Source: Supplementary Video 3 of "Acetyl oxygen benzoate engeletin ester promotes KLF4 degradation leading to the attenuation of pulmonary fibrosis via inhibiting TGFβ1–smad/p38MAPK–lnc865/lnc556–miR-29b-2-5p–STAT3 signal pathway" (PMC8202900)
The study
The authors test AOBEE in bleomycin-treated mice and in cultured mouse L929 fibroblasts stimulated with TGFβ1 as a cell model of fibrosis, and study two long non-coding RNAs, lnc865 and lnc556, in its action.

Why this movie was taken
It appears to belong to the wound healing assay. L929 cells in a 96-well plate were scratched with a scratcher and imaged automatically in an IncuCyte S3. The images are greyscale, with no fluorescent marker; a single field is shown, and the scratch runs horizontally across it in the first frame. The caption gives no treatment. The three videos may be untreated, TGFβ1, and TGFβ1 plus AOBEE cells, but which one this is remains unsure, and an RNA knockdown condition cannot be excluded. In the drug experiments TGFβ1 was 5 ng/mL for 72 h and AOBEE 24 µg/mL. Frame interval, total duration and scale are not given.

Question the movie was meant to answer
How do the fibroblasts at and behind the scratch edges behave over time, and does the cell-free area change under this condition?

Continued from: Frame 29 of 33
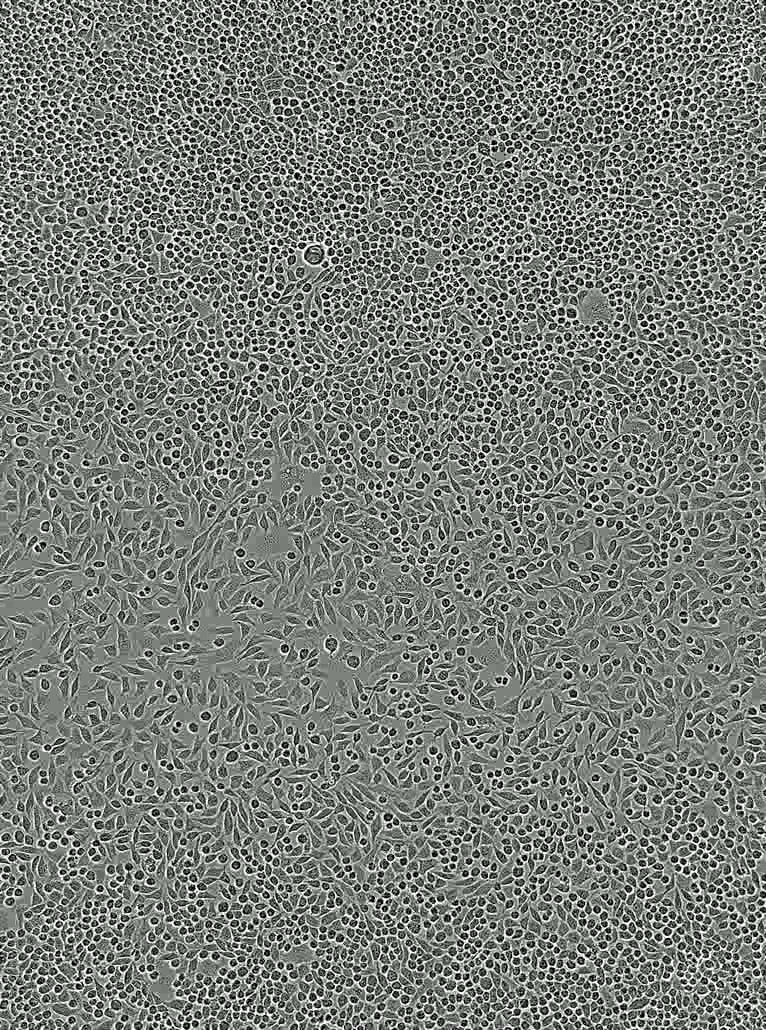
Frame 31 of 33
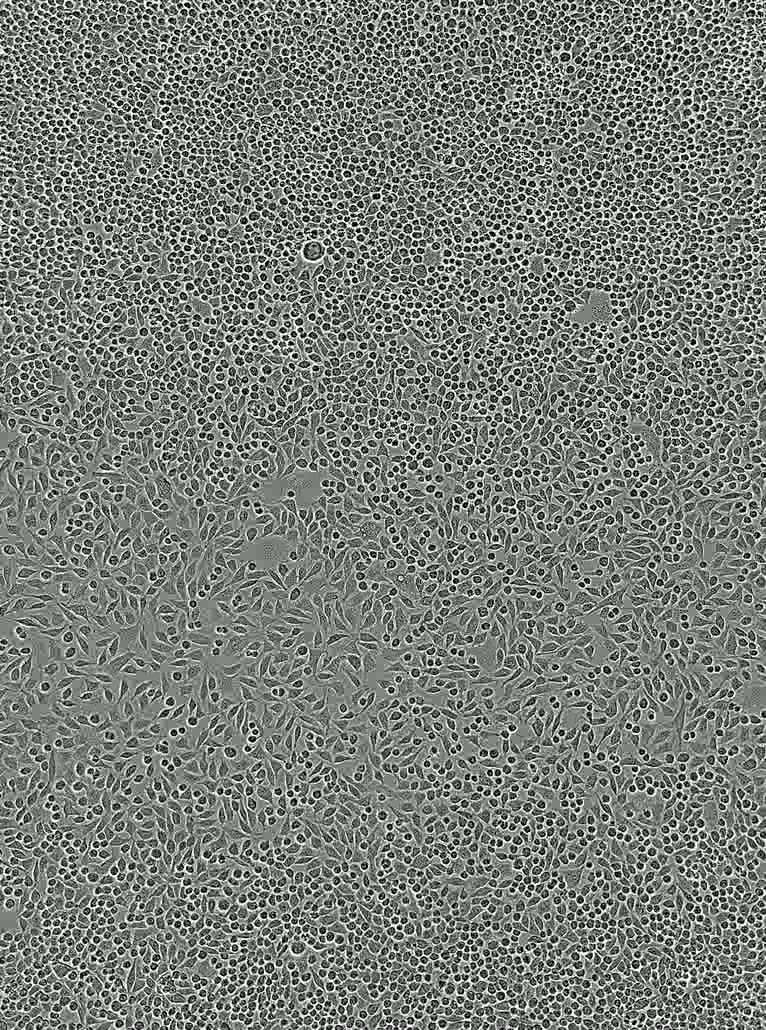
The fibroblasts are now close to restoring a continuous, if loose, layer. Spread cells and round pairs further reduce the bare patches on the left, while the packed sheets still gain cells, so division continues to outrun outward crawling. Of the enlarged round cells seen mid-wound at frame 29, one is still round at frame 30 but has a spread, angular cell in its place at frame 31, which fits re-spreading; another gives way to ordinary-sized cells. Division is likely for some, but daughters cannot be assigned.

In the lower sheet, a smooth, flat area gives way to a large round cell at frame 30 that persists at frame 31, probably another giant cell attempting mitosis. The largest giant cell is still round and unfragmented, with no visible daughters, so prolonged mitotic arrest or weakened adhesion now seems likelier than normal division. The third stays flat, and the smooth margin beside its granular centre now reaches further out, which may be a lamella or a gap left by neighbours. Near the upper front, two smooth patches with granular centres look broader, probably large cells spreading where crowding is lower.

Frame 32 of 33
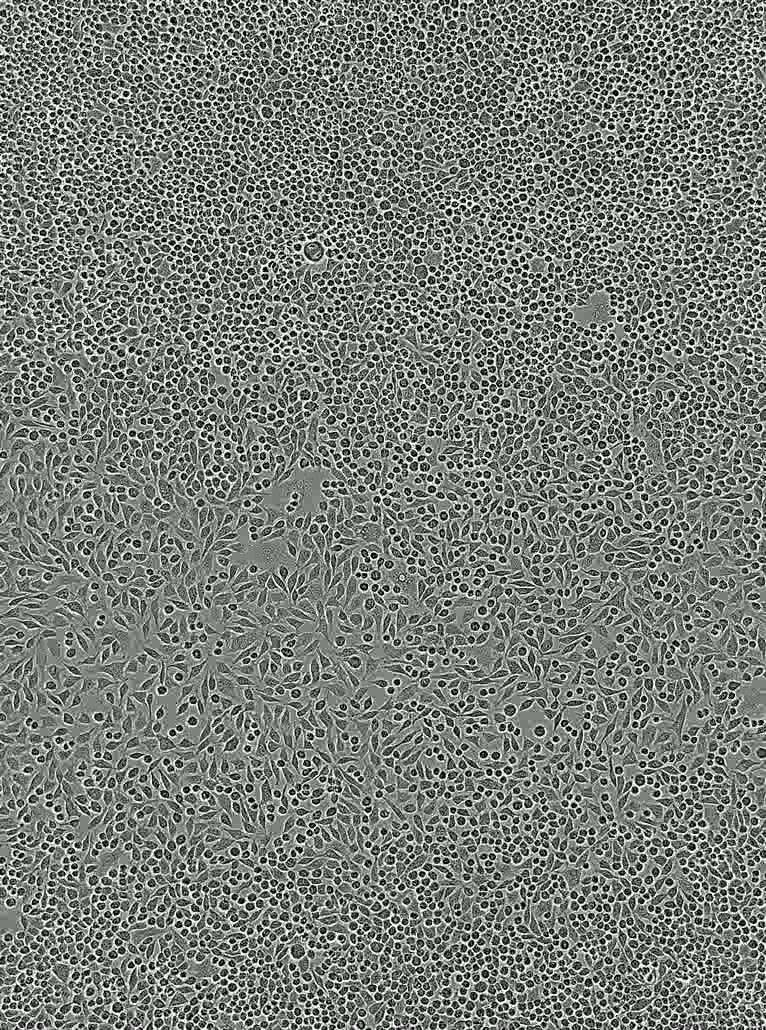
The fibroblasts have nearly stopped changing the outline of the wound, which is now a continuous, loose layer, but the culture is not at a steady state. Small bare patches persist among the spindle cells on the left, while cell numbers still creep up in the wound and in both packed sheets, so division has not yet been shut off by crowding. The wound band remains clearly sparser than the sheets.

Large cells continue to change shape. Mid-wound, right of centre, a large round cell stands where a big spread cell lay at frame 31, beside newly open smooth space, as expected if it pulled in its edges, probably for mitosis. The largest giant cell remains a single round body of unchanged size without visible daughters, and the giant that rounded in the lower sheet also stays round, so both look delayed or arrested rather than dividing normally. The third giant cell stays flat and granular, with its smooth extension still present. The two smooth patches near the upper front stay open, with small round cells at or over the upper one.

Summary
L929 fibroblasts close this wound as loosely connected individuals, crawling into free space while division more than replaces the cells that leave. At frame 1 two crowded sheets face an open scratch, with many rounded cells at the margins. Edge cells have largely spread by frame 2, and both margins fray into belts of spindle and triangular cells by frames 5–9. About a third of the bare area is gone by frame 5, half by frames 7–8, and more than 90% by frame 17, when cells cross the whole wound. Frames 20–32 are mainly infilling, leaving a continuous but looser band with small bare patches. Cells point in varied directions throughout, so net advance probably comes from having more room ahead than behind. Meanwhile the sheets become denser, and the number of cells in the field roughly doubles by an approximate count. Crawling within the field cannot do this. Proliferation is the simplest explanation, supported by two isolated cells in the gap that round up and leave spread daughters (frames 8–10 and 11–13), although some cells could also enter from outside.

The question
The movie answers the descriptive question clearly: the cell-free area shrinks from a wide, continuous gap (frame 1) to a band colonised along its whole length (frame 17), then to scattered small patches (frame 32). Edge cells disperse and crawl inward (frames 5–13), while cells behind them stay packed and become denser. It only partly answers how closure happens, because the shares of migration and division were not separated. The paper's two companion movies close more slowly: their bare area halves near frames 13–14 and is still about 30–40% of its early value at frame 17. But this well starts with a visibly denser sheet, each condition is one field, and the labels, frame interval and scale are unknown. The faster filling therefore cannot be assigned to TGFβ1, AOBEE or knockdown, and may partly reflect starting density.

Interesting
First, very large flat cells round up and meet different ends. One leaves three or four small cells (frames 5–7), one leaves two large daughters (frames 17–20), two become lobed and then re-spread as single giants (frames 20–25), and the largest rounds by frame 27 and stays round to frame 32. This suggests polyploid cells undergoing multipolar, bipolar and failed divisions; polyploid human cancer cells can also divide in either a bipolar or a multipolar way [PMC6721694]. I am confident of the shape changes and fairly confident of the two divisions, less so of cytokinesis failure. Histone-reporter imaging with DNA-content measurement would test it.

Second, cells behind the wound keep compacting while the centre stays loose (frames 13–32). Growth continues despite crowding, with limited pressure-driven outflow. The density difference is clear; its cause is not. EdU labelling by distance from the wound, nuclear tracking and mitotic inhibition would separate the contributions.

Third, spread cells appear mid-gap by frame 2, ahead of both fronts, probably re-attached scraped cells. Some cells ahead of the fronts later divide there (frames 8–13), so early settlers may found local colonies and inflate apparent migration. I am fairly confident the first ones did not crawl there, but unsure of their contribution. Washing more thoroughly or lineage-tracking them would test it.

